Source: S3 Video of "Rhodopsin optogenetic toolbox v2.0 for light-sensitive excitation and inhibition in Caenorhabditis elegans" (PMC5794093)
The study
The authors express light-activated rhodopsins in C. elegans, in body-wall muscle or in cholinergic neurons. They shine light on the animals and measure body length from video, and in some experiments record currents from muscle.

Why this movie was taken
It is a representative example of the behavioural assay for ACR1, a natural light-gated anion channel from the alga Guillardia theta, expressed as an eYFP fusion in cholinergic neurons (unc-17 promoter). The animals are young adult hermaphrodites, grown overnight with the cofactor all-trans retinal and filmed freely moving on unseeded agar plates, through a 10x microscope. One worm is shown, before and during the light stimulus. For this strain the paper describes 5 s of blue light (470 nm, 1 mW/mm²), but also other intensities and green light (520 nm); which was used here is not stated. The red-pink background is not explained and is not described as a reporter. There is no printed clock or scale bar, and frame timing is not given.

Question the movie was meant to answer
Do the worm's body length and locomotion differ between the period before the light and the period during it, and if so, how?

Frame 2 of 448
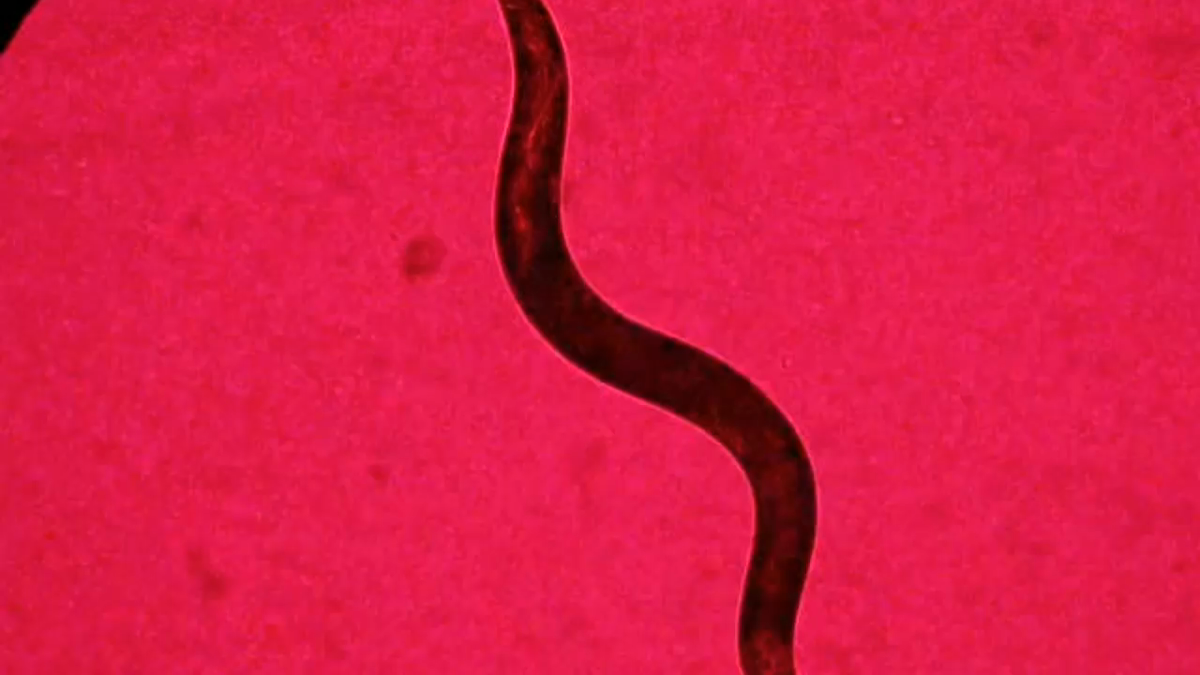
The worm holds an S-shaped posture, with neighbouring body regions bent in opposite directions, as expected if its motor circuit is patterning muscle tone along the body. In *C. elegans*, cholinergic motor neurons release acetylcholine onto dorsal or ventral body-wall muscle, and also excite GABAergic neurons that relax the muscle on the opposite side. One side shortens while the other yields, and the pressurised body inside its elastic cuticle turns this into a travelling bend. Basal acetylcholine also keeps the muscles partly contracted, so body length reports muscle tone.

The experiment places ACR1, made light-sensitive by retinal, in the cholinergic neurons. Light should open it to chloride; if the neurons' chloride gradient is inward, they will be hyperpolarised or shunted, acetylcholine release will fall, and the worm should stop and lengthen.

For now the bends are smooth and the body shows no limpness or kinks, so the worm is probably in its pre-light state, with red illumination likely chosen to spare ACR1. One frame cannot show whether it is crawling. Both ends lie outside the field, so neither full length nor head direction can be judged yet. The dark mid-body reflects light-absorbing gut and gonad, not the eYFP fusion.

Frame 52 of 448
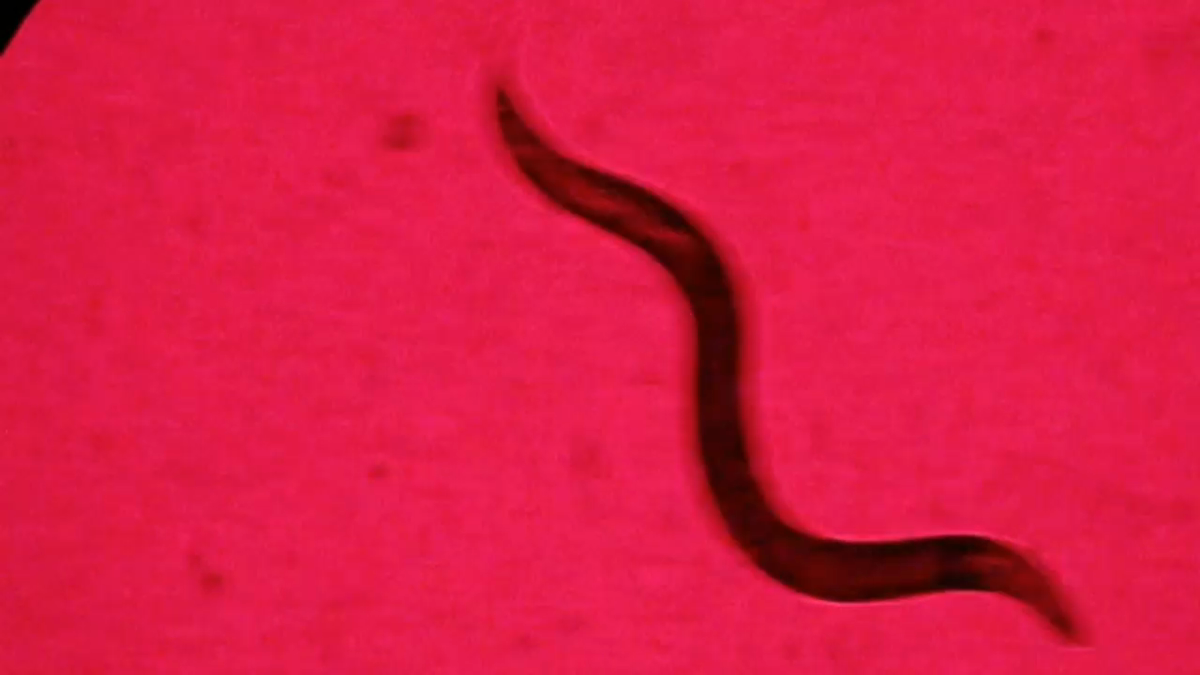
The cholinergic motor circuit is driving ordinary forward crawling, so ACR1 is not visibly silencing it yet. The blunter end leads across the agar, with the paler pharyngeal region behind its tip, while the slender, pointed tail follows. This worm is therefore travelling head first, even allowing for the plate being shifted beneath the objective. The head swings one way and then the other, and the bends behind it pass toward the tail.

In *C. elegans*, B-type cholinergic motor neurons drive this forward wave. Local stretch-sensitive feedback passes each bend to the next region, while acetylcholine-driven GABA neurons relax the opposite muscle. The smooth bending here suggests that acetylcholine release is still rhythmic and coordinated, giving a working pre-light baseline.

Both ends are now nearly in view, but blur softens the tail tip. The body's sudden apparent thinning comes with that blur, so it is not evidence of muscle relaxation or lengthening.

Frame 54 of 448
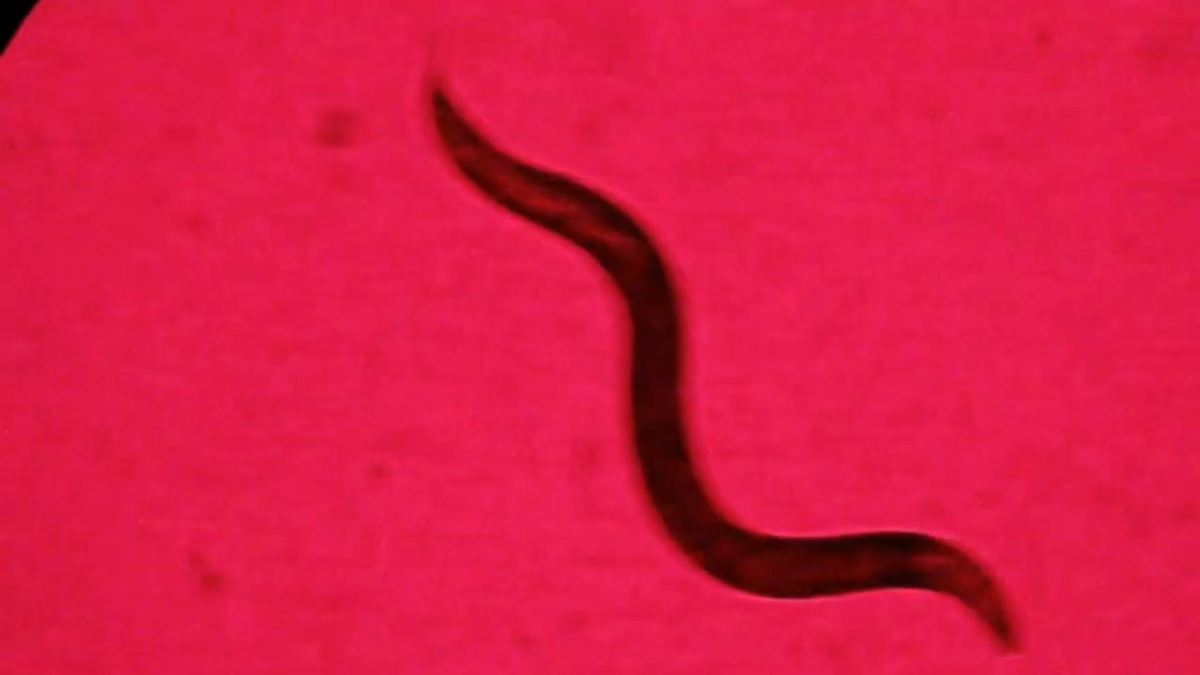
The worm's neuromuscular system largely holds its posture over these two frames while the head makes a slight advance. Most of the apparent sideways travel is the plate being moved to follow the animal: a spot on the agar shifts almost exactly with the worm, while the optical specks and field edge stay fixed. Relative to that spot, the head tip moves forward a little and bends slightly more, the mid-body barely changes, and the tail nearly keeps its place.

This is probably a small fraction of one crawling cycle, with head motor neurons steering the tip and the same dorsal and ventral muscles still holding the bends behind it. So brief a hold cannot be read as ACR1-induced paralysis, and the body shows no clear lengthening or loss of bends. As the image sharpens, the body again looks thicker, supporting the view that its earlier thinning was not a change in muscle tone.

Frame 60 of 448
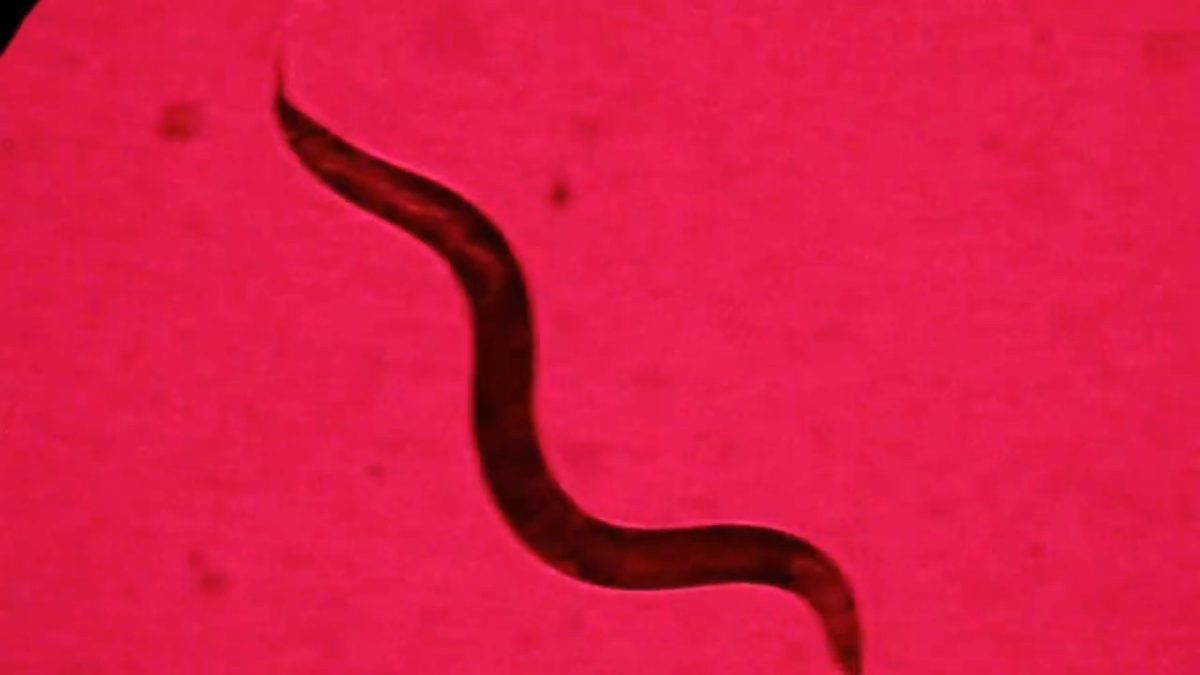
The worm's motor circuit is still producing forward crawling, so the brief near-hold in my last note was not a stop. Measured against the agar spot near the tail, which shows that most of the sideways travel is plate movement, the head advances by roughly half a body width or more and the tail follows by less. The main bends stay nearly fixed on the agar while the body slides through them, so each bend passes tailward along the body. Different muscle cells must therefore be taking over the contraction, probably as B-type cholinergic neurons are recruited in sequence.

The head also curls more tightly toward the side it was already bent to, which suggests head motor neurons are still contracting that side and setting the next bend.

I see no ACR1-like arrest or limpness. The body looks thicker and the tail whip clearer, but focus has sharpened, and the head tip reaches the field edge, so length cannot be compared.

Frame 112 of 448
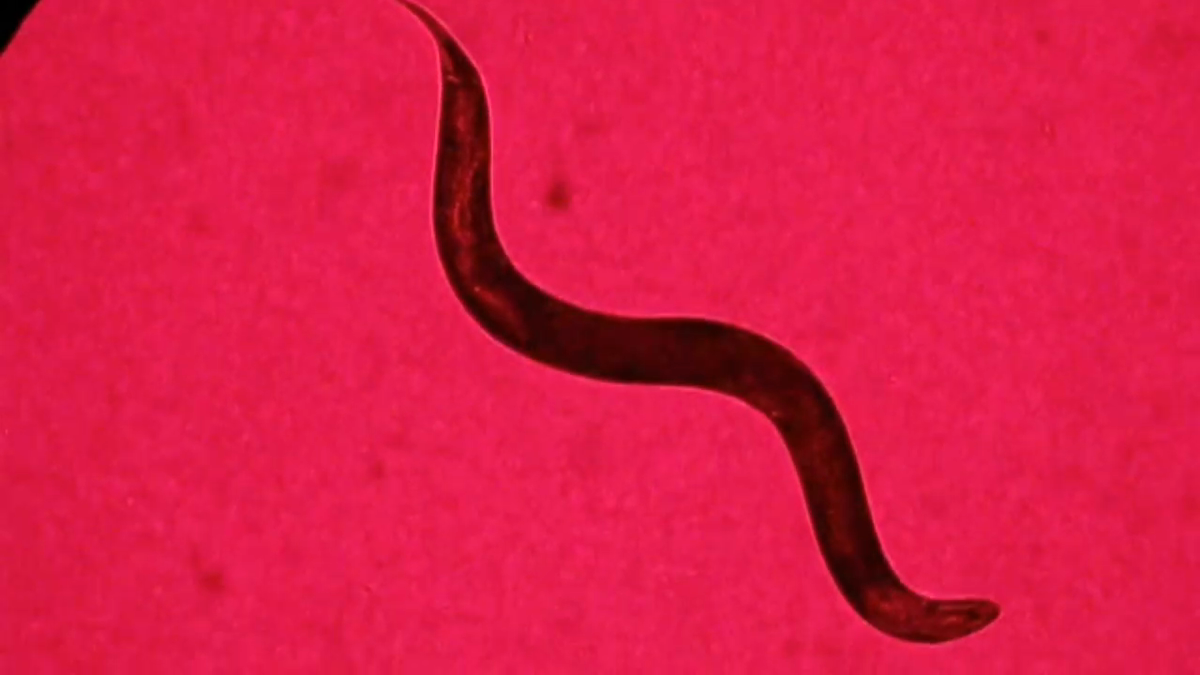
The cholinergic motor circuit is still driving vigorous forward crawling, with fresh bends set at the head and handed back along the body. The bend that lay in the neck now sits near mid-body, and the tail is drawn through the curve ahead of it. A paler patch of internal tissue in the rear half has passed from one bend toward the next, so muscle that was holding one curvature has yielded to the opposite one.

The head first straightened, then curled again to its old side, and late in the interval swung sharply the other way, starting the next bend. Probably head motor neurons switched excitation from one set of muscles to the other, and B-type neurons will relay this change backward.

Such repeated alternation needs phasic acetylcholine release, which argues against effective ACR1 silencing so far. I see no limpness or clear lengthening, but the tail tip is now cut off, so length is not a firm measure.

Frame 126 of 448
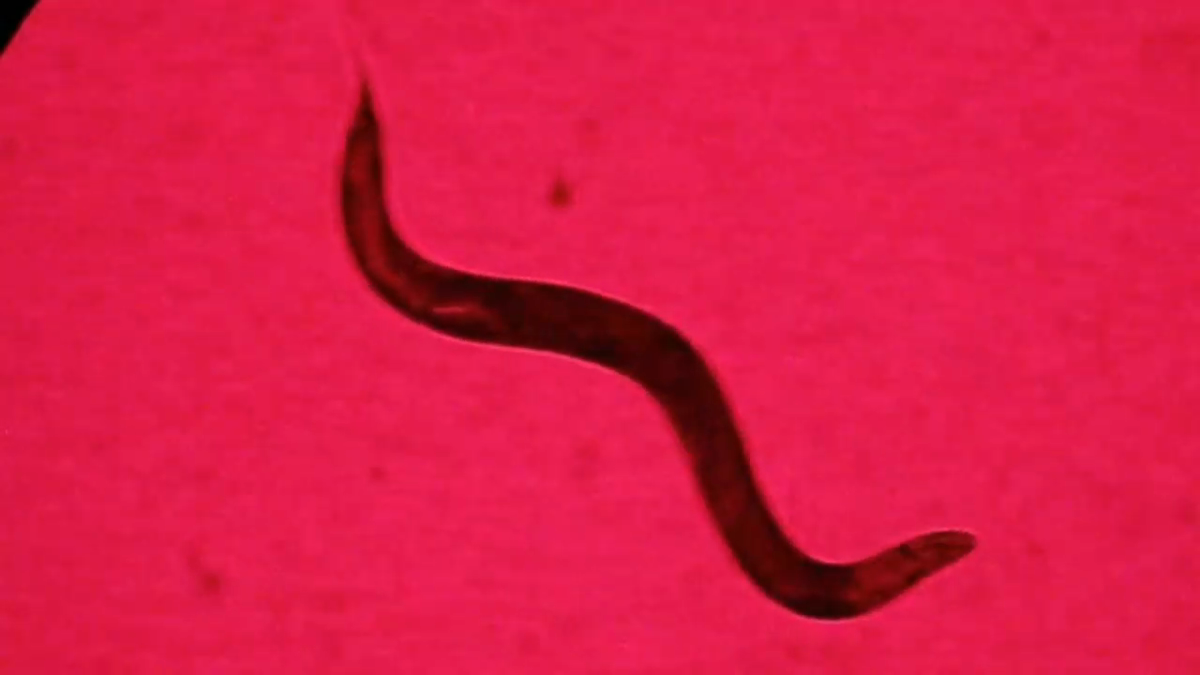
The cholinergic circuit keeps forward crawling going, and the bend the head had just begun in the last note has now become a full neck bend. The head first curls deeper into that turn. The front of the body then feeds through it, so the curve comes to lie behind the head, as expected if B-type neurons are recruiting successive muscle cells. Late in the interval the tip flattens and starts to tip back the other way, probably as head motor neurons shift drive to the opposing muscles.

Farther back, the pale tissue patch leaves the rear bend and enters the straighter stretch ahead of it, while the tail base is drawn down into that curve. Front and rear therefore advance together, with no stalled region.

Such alternation argues against effective ACR1 silencing yet. The final sideways shift and slimmer look coincide with plate motion and blur, so they do not show relaxation or lengthening.

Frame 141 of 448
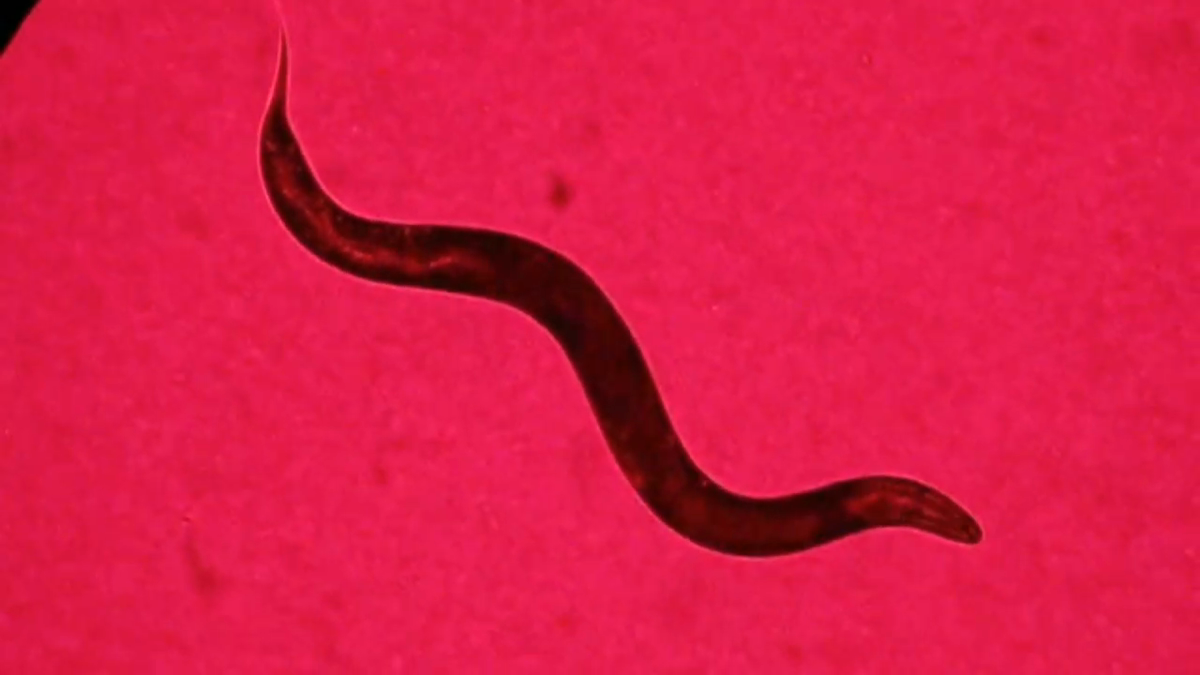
The worm is still in its forward gait, and the head reversal that was only starting in the last note is now a definite bend. The head first extends and straightens, then its tip dips and curls steadily toward the opposite side. Head motor neurons are probably now exciting the muscles on that side, while those that held the old curve yield.

Behind it, the previous neck bend lies farther from the head tip and is broader, so successive muscle cells have taken it over. The tail base keeps drawing into the rear curve, and the bends hold their order. Set against these bends, head and tail base each advance by roughly a body width, though this assumes little slip, since the whole-body sideways shift is mostly the plate moving.

The cholinergic wave therefore spans the body, with no sign of ACR1 silencing. Sharper focus restores the body's thickness, confirming that the slimmer look was blur. The tail whip is now in view, ending where a paler line, probably its track, continues behind it. Along the midline, head tip to tail base varies by only about 1% once focus returns, so muscle tone is steady and this is a usable baseline for length.

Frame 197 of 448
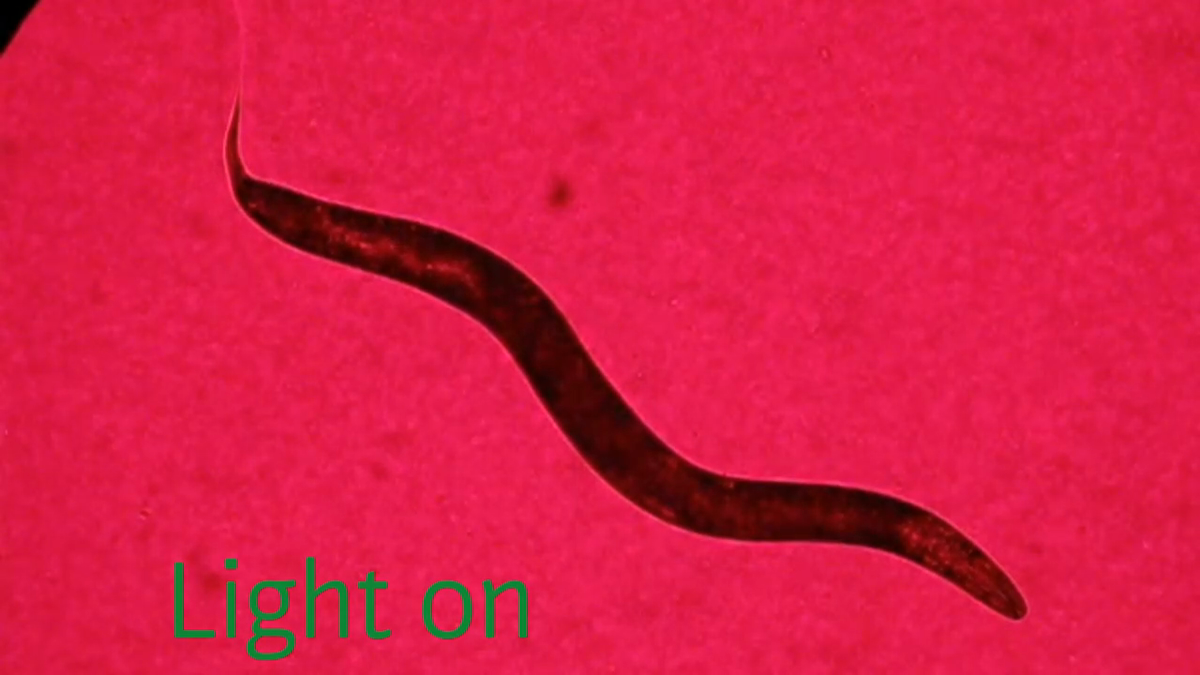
The cholinergic circuit has now fallen largely silent: the travelling wave has stopped and the worm has lengthened. Until just before the stimulus the head was actively driven, curling ever more sharply toward its new side. That curl began to open two or three frames before the "Light on" mark appeared at frame 154, so the label probably lags the lamp slightly. Within about 15 frames the head extended, the bends flattened and the wave stopped over still agar. The midline from head tip to tail base grew by about 5%, most strongly in front, where a spot in the body wall moved about 8% farther from the head tip. Length along the midline is not gained by straightening, so muscle tone itself fell.

Light-opened ACR1 probably hyperpolarises or shunts the cholinergic neurons. Muscle loses its acetylcholine, and GABA neurons lose their excitation, so both sides slacken together. In other work, ACR1 in all cholinergic neurons also elongates worms (PMC6173582). Shallow curves may persist because surface film and friction hold a limp body. An ordinary pause is less likely given the timing and the lengthening.

From about frame 175 the rear departs from this. The tail base draws headward, and the rear fifth of the body ends about 12% shorter than before light, while the front stays long. Passive slackening does not readily explain that, so some posterior muscle is probably contracting.

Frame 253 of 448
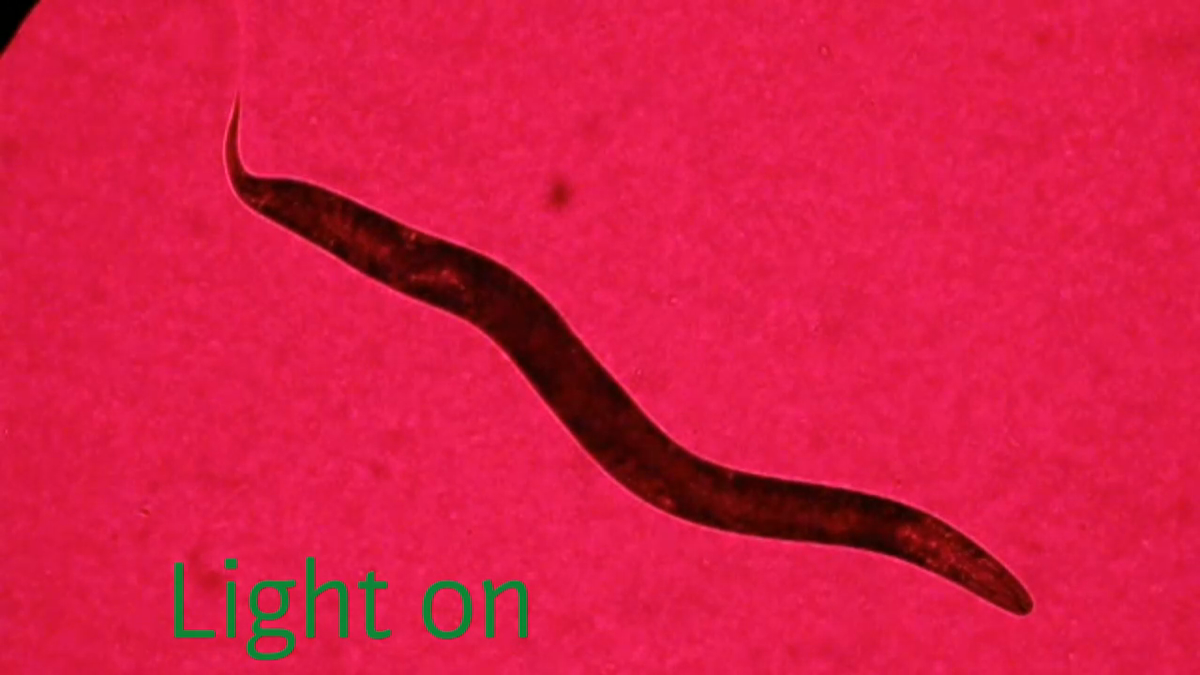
The worm stays paralysed through continued light, with no new head swing or travelling bend, so its cholinergic drive remains too weak to run the crawling rhythm. ACR1 probably keeps enough channels open throughout, although acetylcholine release is not measured. The front stays slack: it remains about 9% longer than before light, while the bend behind the neck flattens and the head creeps slightly forward.

The rear does the opposite. Until about frame 220 the tail base and whip draw headward, the tail end becomes blunt, and the pale internal patch moves slightly tailward, so the rear fifth bunches up to nearly 20% shorter than before light. It then holds, and only begins to ease by the end. Because this cancels the lengthening in front, head tip to tail base is back near its pre-light value, although the paralysis has not lifted.

Shortening with little bending means dorsal and ventral muscles pull together. A likely but unproven candidate is the posterior body contraction of the defecation programme, in which protons from the intestine open channels on posterior muscle without needing a motor neuron (PMC4657007). ACR1 in cholinergic neurons should spare that route. Incomplete silencing of posterior motor neurons is the alternative.

The faint line beyond the tail is probably a track, so the whip tip is in view.

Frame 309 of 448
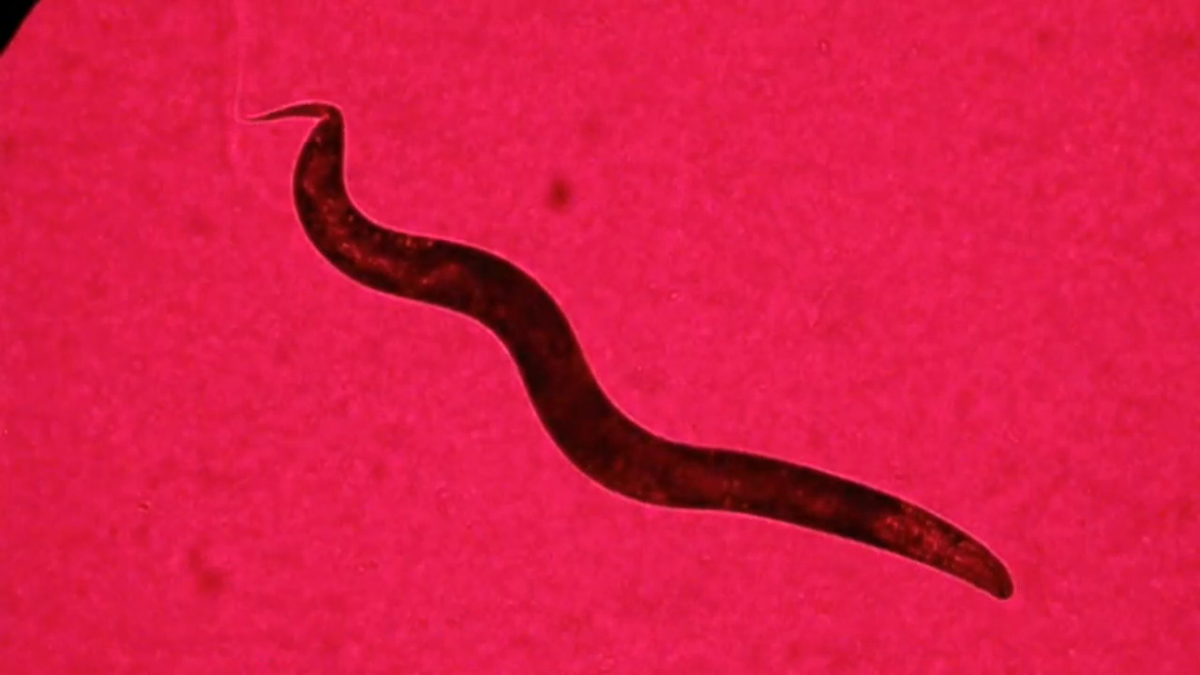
Posterior muscle bends the rear of the worm while the light is still marked on, but the front remains silenced. After little change at first, the rear half curves quickly from about frame 260: the tail base swings across, the thin whip folds the opposite way, and the shortened rear partly re-extends. The mid-body bend then tightens slowly and drifts tailward by about half a body width. A slack body should settle straighter, so this needs asymmetric muscle contraction.

The front stays fairly straight and about 8% longer than before light, with no new head swing, and the head draws back slightly over still agar. ACR1 therefore probably still holds the anterior motor neurons. A general fading of ACR1 is less likely, since in other work worms expressing it in neurons stayed almost motionless through two hours of light (PMC6536681). In crawling larvae, the posterior contraction of defecation relaxes unevenly and leaves just such a posterior bend (PMC4657007), so this may be its release. Escape of some posterior motor neurons could also explain it, especially the mid-body tightening.

The tail-first order resembles the start of a reversal, which A-type cholinergic neurons drive in *C. elegans*, but no backward wave has run. The "Light on" mark disappears at frame 306, so the tail bend cannot be recovery triggered by it. Only in the last frames does the body begin to shorten and the head tip to bend.

